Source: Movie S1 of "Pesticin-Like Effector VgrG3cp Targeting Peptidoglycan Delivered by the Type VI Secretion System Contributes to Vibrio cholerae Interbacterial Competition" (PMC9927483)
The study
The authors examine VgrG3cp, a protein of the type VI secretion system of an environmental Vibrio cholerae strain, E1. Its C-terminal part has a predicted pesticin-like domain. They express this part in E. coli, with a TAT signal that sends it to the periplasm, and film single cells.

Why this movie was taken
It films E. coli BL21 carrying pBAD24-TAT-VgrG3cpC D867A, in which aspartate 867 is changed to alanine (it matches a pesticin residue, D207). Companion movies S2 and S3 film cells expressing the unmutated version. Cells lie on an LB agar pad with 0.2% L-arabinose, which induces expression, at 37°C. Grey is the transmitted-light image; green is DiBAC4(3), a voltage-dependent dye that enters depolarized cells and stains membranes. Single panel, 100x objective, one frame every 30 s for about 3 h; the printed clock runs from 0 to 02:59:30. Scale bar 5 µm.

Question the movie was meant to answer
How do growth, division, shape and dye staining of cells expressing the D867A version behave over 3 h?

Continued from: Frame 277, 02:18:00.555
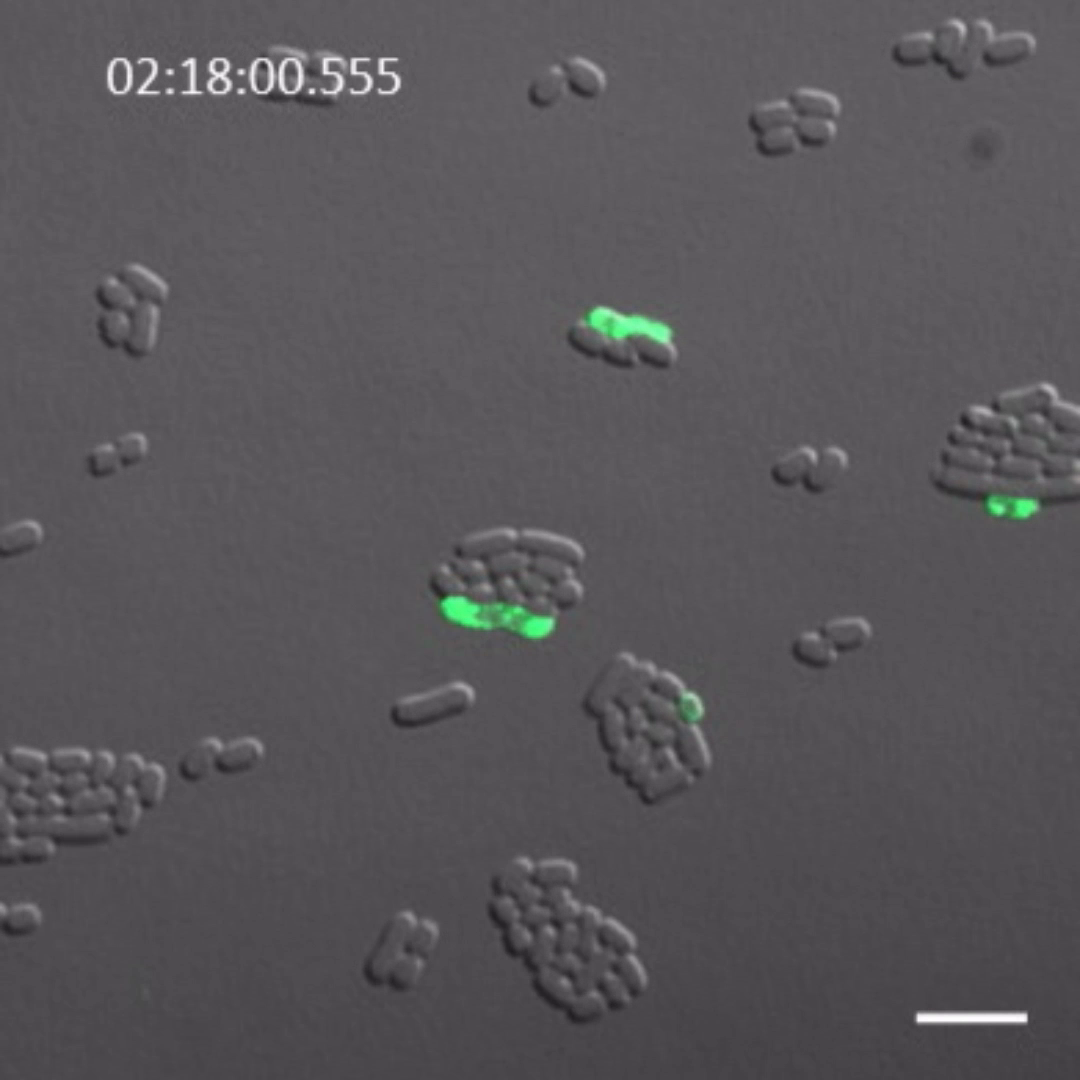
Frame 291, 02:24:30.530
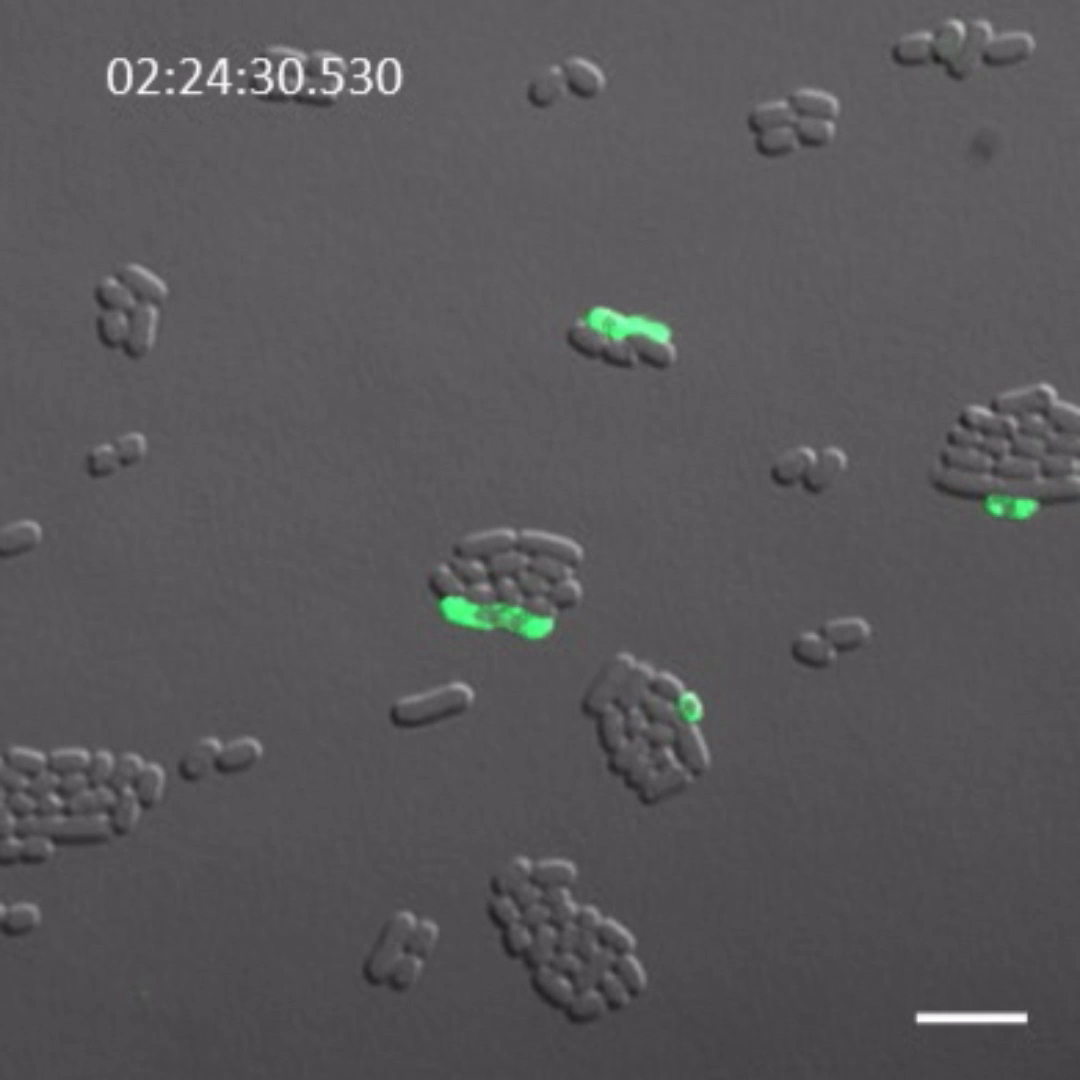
The short cell on the flank of the compact cluster is losing more of its membrane potential. DiBAC4(3) nearly doubles over these six and a half minutes, most clearly from about 2:21, and by 2:24 its rim is bright all round while the centre stays darker. The long-dead cells are equally bright at both ends of the interval, which argues against focus alone. Dye is probably still accumulating mainly at the envelope as the inner membrane depolarizes. The cell keeps its outline and does not burst.

A second loss is starting in the buckled chain: one of its upright middle daughters shows a trace of dye from about 2:20, clearest by 2:24, while the adjoining cells still exclude it. Earlier partial stainers reversed, so this is tentative. Scattered onset among arrested cells fits individual energy failure or membrane leakage; a role for D867A protein cannot be separated from these.

Rods show no measurable extension, against 16–25% for a 20–30 minute doubling.

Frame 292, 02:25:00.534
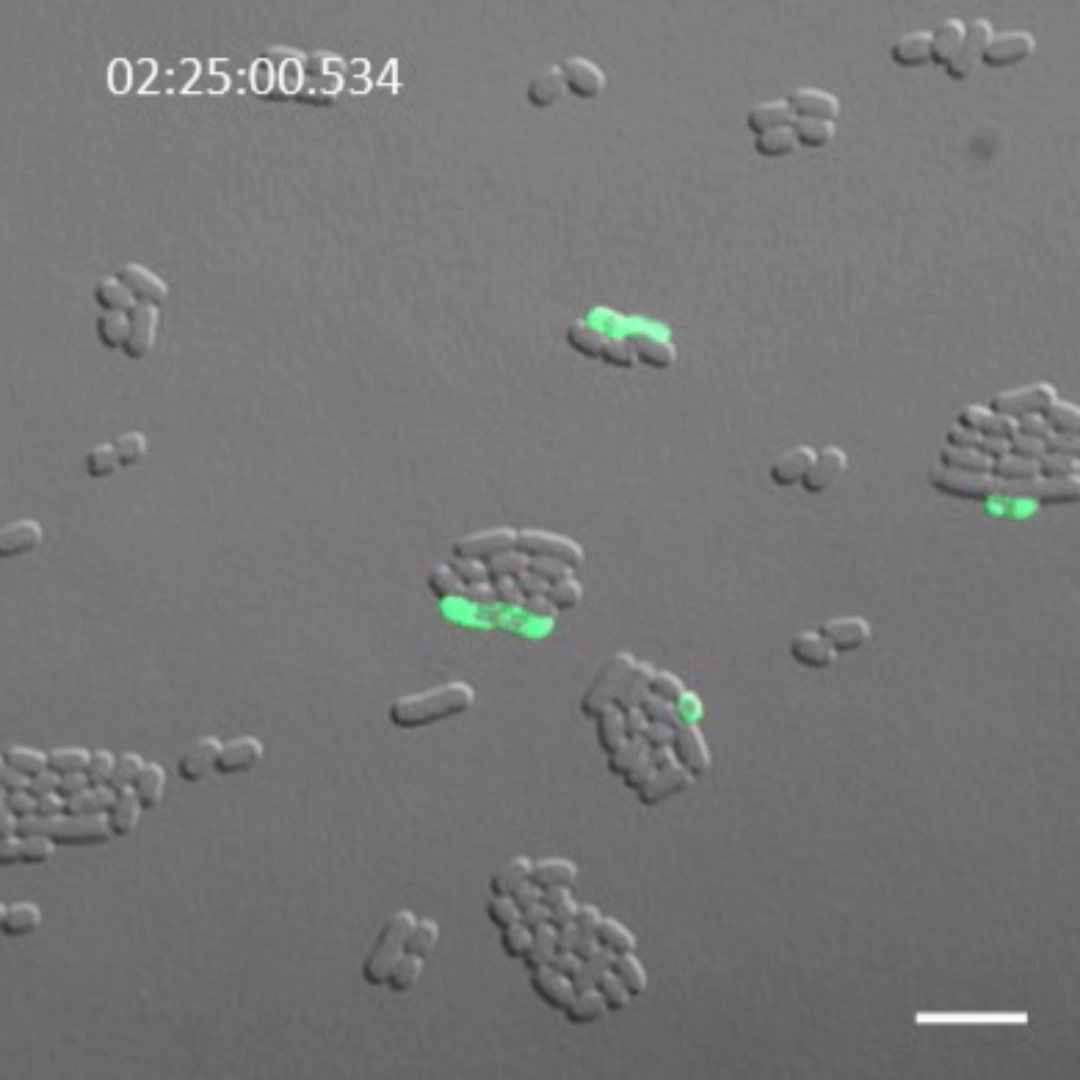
The cells do not visibly change over these 30 seconds. Even a 20–30 minute doubling would lengthen a rod by only about 1–2%, so this interval cannot test whether growth arrest continues, and the clefts between daughters keep their depth and angle.

The short cell on the flank of the compact cluster stays depolarized, with DiBAC4(3) still strongest at its rim and its centre darker. It neither recovers its potential nor bursts, and its touching neighbours still exclude the dye. The cell joined to the short stained rod also stays stained.

The faint staining in the upright daughter of the buckled chain is harder to see now, but a brighter transmitted-light background would hide so weak a signal, so this does not show recovery; its loss of potential remains tentative. Most arrested cells still exclude the dye and keep their shape, so membrane failure remains confined to scattered individuals.

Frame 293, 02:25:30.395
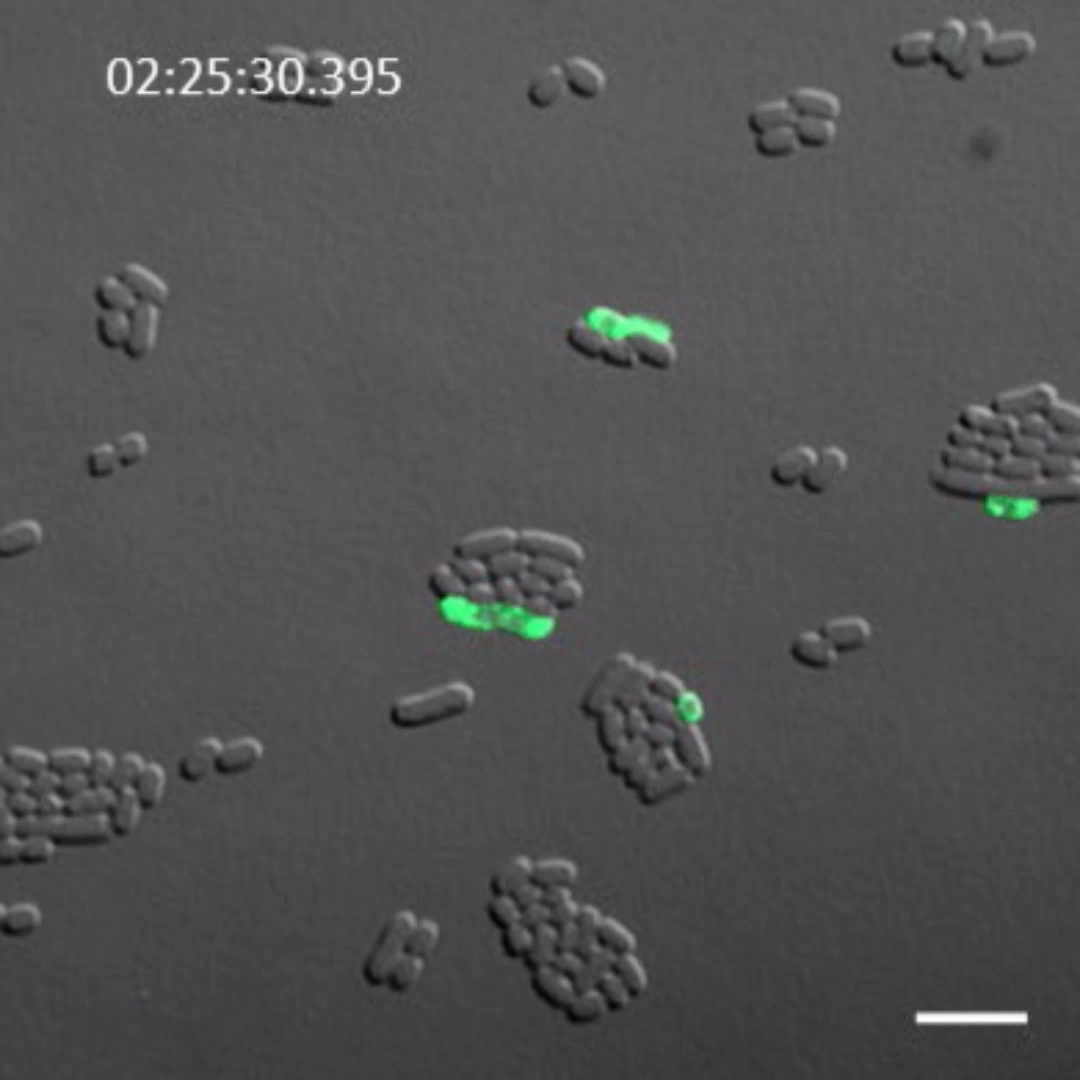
The cells do not visibly change over these 30 seconds, which is too short to test the growth arrest: no rod lengthens, no cleft deepens, and none bulges or lyses.

The upright middle daughter of the buckled chain again shows faint DiBAC4(3) staining now that the transmitted-light background is darker. This supports the view that its signal was only hidden half a minute ago, so it is probably still slightly depolarized, although so weak a signal stays tentative. Its chain neighbours still exclude the dye.

The short cell on the flank of the compact cluster keeps a bright rim and darker centre, so it has neither regained its potential nor clearly lost more. The cell joined to the short stained rod also stays stained. Most arrested cells still hold their potential and wall shape, and the losses remain scattered among individuals.

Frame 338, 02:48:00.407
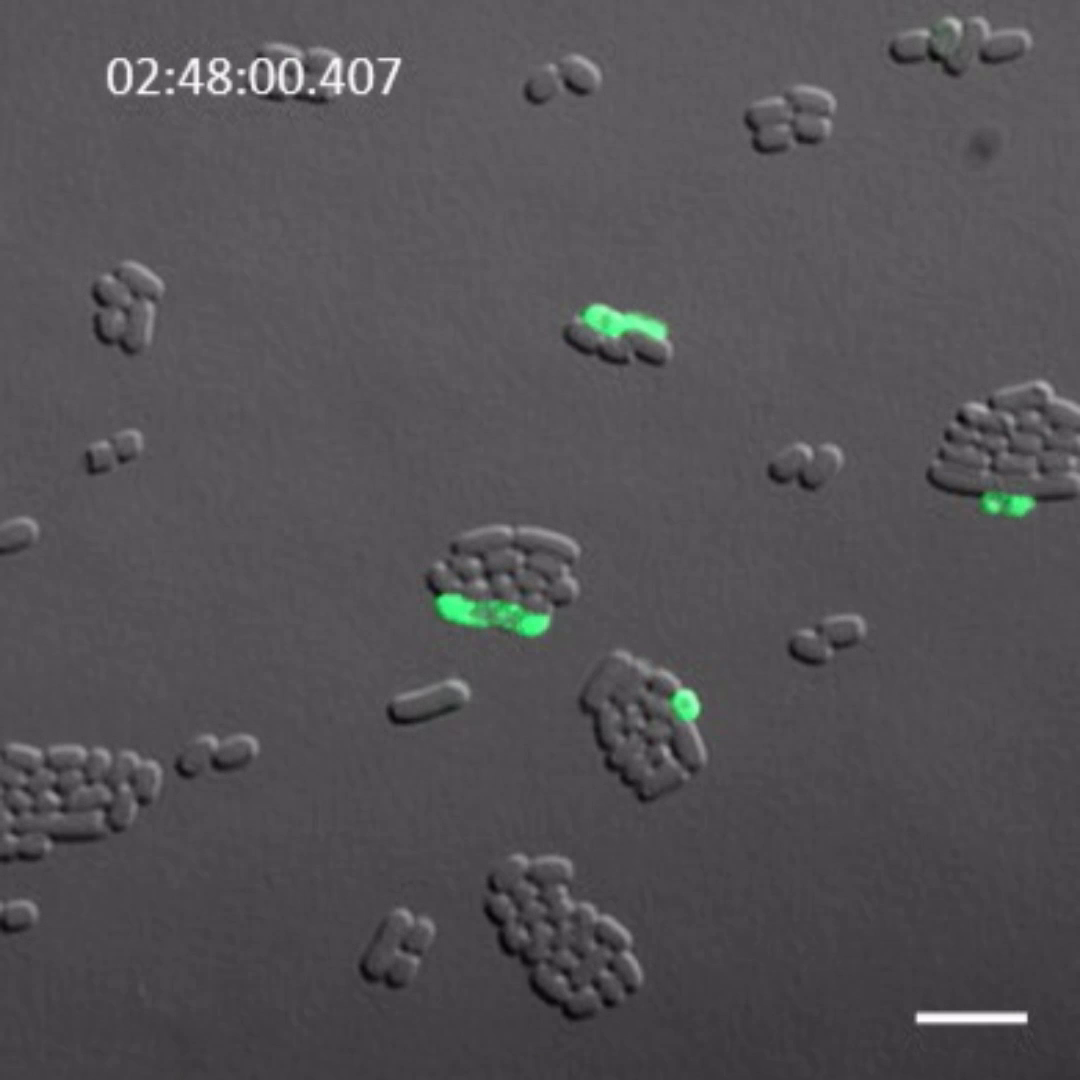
The short cell on the flank of the compact cluster has now lost most of its membrane potential, gradually over these 22 minutes. Its DiBAC4(3) rim thickens and the dark centre shrinks to a small spot, despite some focus flicker. The dye is probably now binding throughout the cell as well as at the envelope, so recovery looks less likely. The cell stays compact without bursting, and its neighbours still exclude dye.

The upright daughter in the buckled chain now has a clearer stained outline, which supports its depolarization being real, though it remains weak and could reverse. The adjoining end cells stay unstained. The undivided isolated rod near the compact cluster also begins to show a trace of dye toward one end, from about 2:46, too weak to be sure of yet. The cell joined to the short stained rod shows no recovery.

The other rods and clusters show no measurable extension, where a 20–30 minute doubling would add 68–118%, and no clefts visibly deepen. Arrested cells are therefore losing potential one by one, probably through energy depletion or leakage, with no visible wall failure. A contribution from the D867A protein cannot be excluded without an uninduced control.

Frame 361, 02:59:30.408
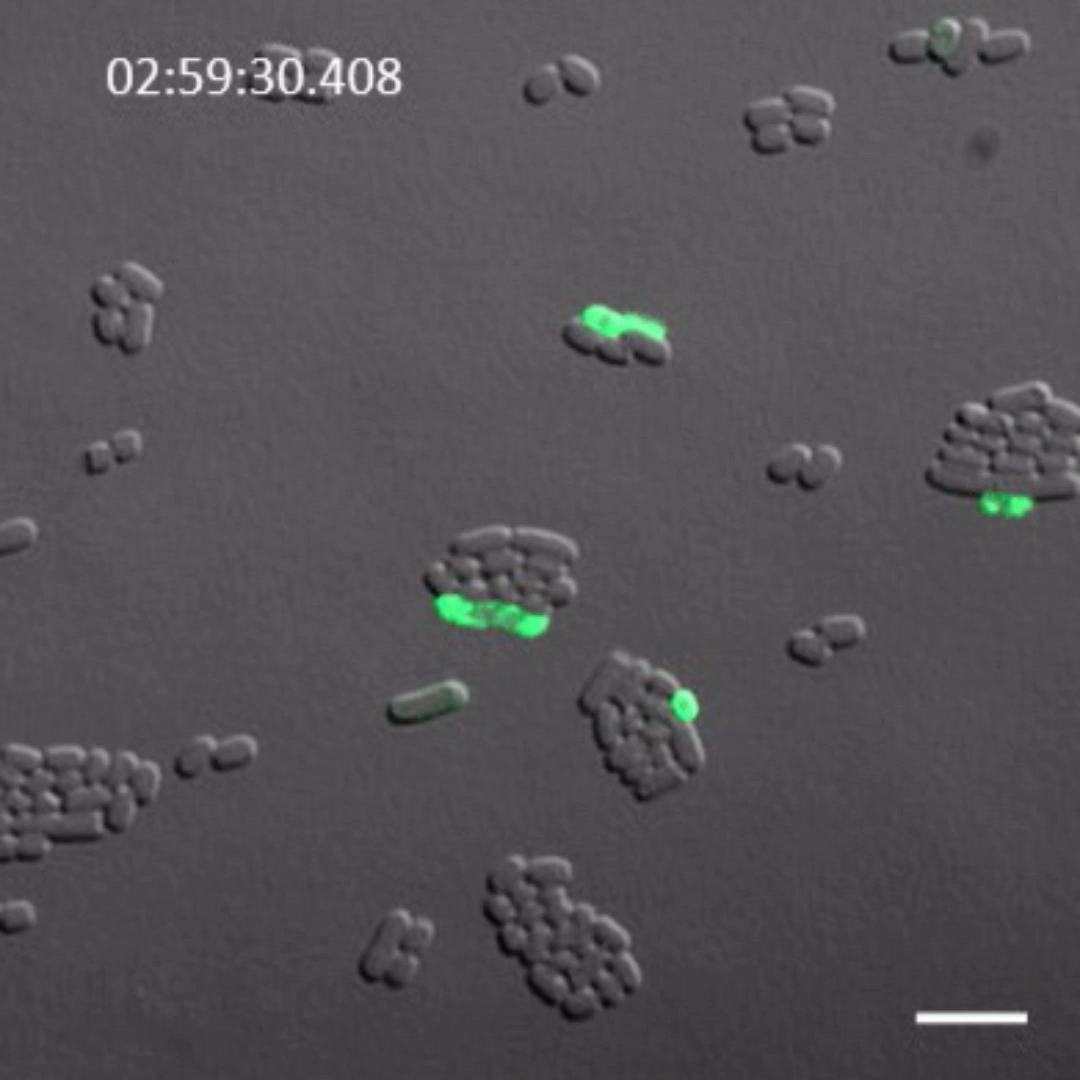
Another cell is now clearly losing its membrane potential: the undivided isolated rod between the compact cluster and the long stained cell's cluster. The trace of DiBAC4(3) near one end at 2:48 strengthens through 2:51 and spreads along its body by 2:59, still brightest toward that end. It touches no other cell, so dye spreading from a dead partner cannot explain this onset, which favours failure within individual cells. The rod keeps its length and smooth outline, so its wall has not visibly failed, and such weak staining could yet reverse.

The short cell on the flank stays strongly depolarized, and the upright chain daughter stays weakly stained, without recovery.

No rod extends measurably, against 30–49% for a 20–30 minute doubling. Over three hours, these D867A-expressing cells grew slowly, finished divisions and arrested, mostly as polarized rods or short daughters. A few daughters look somewhat plumper than their mothers, partly through softer focus, but none becomes a sphere or lyses. In the companion film of the unmutated version, cells are round and swelling, and some burst, which fits lost wall damage in the mutant if the two proteins are made equally; the cause of arrest requires an uninduced control.

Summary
Each E. coli rod resists turgor with a peptidoglycan mesh, which it must cut and extend to grow and divide. An energized inner membrane largely excludes DiBAC4(3). Arabinose should send the D867A domain to the periplasm, although this movie does not show its level.

Three cells were already strongly stained at 0:00 and never grew, so they were probably dead or depolarized beforehand. The others elongated slowly, with growth fading from about 0:55 and ending by about 1:30; isolated rods and pairs gained only about 12–38% in length. Midcell constriction continued meanwhile: waists were clear by 0:35, many daughters hinged at deep clefts by 1:34, and some clustered rods still split up to about 2:00, after extension had stopped.

Two cells took up dye around 0:25–0:35, nearly cleared it and restained. One cleared again by 1:57; the other, joined to a dead rod, stayed stained. Three more began staining: a cluster-flank cell (about 2:08), a chain daughter (about 2:20) and an isolated rod (about 2:46). None became spherical or burst.

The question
The movie answers this clearly for these cells. They grow slowly, mostly divide once (one isolated rod never does), stop extending by about 1:30, and mostly remain intact, dye-excluding rods or short daughters. Frames 0:00 and 0:35 show elongation and septation, 1:34 shows deep clefts, and 1:34 to 2:59 show arrest. Depolarization is rare: four cells that began unstained are stained at 2:59, and the flank cell strengthens between 2:24 and 2:59.

It only partly addresses what D867A does. In companion movie S2, cells with the unmutated version are already nearly round at its first frame, then swell, and some burst and stain. The rods kept here therefore fit lost wall-damaging activity, but this needs proof of comparable expression, export and preparation. Without an uninduced or empty-vector control, the slow growth and arrest cannot be assigned to the protein.

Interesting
1. Cells divide without doubling in length, leaving short daughters, some slightly plumper than their mothers. Septation may outlast side-wall growth as nutrients or energy fall, as in reductive division (PMC12706056), or expression burden or residual D867A activity may slow elongation. The short daughters are fairly certain; the plumpness is less so, because focus softens, and the cause is unknown. Fluorescent D-amino acids with FtsZ imaging, on fresh pads with and without arabinose, would test this.

2. One cell in the right-hand cluster stains, nearly clears, restains and clears again, and the end where dye first entered stays brightest throughout. Its potential may fluctuate without killing it, through leakage or poor energy supply, perhaps worse in one daughter. I am moderately sure, because the signal is weak and focus varies. A second potential reporter, an ATP sensor and tests of regrowth on fresh medium would help.

3. The cell joined to the dead rod stains within a minute, recovers over about 25 minutes, then restains slowly and persistently. They may be sisters sharing a defect or an incomplete septum, or dye may spread between them. This is one pair, so I am unsure. Lineage tracking from before staining, and photobleaching one partner to test exchange, would separate these.

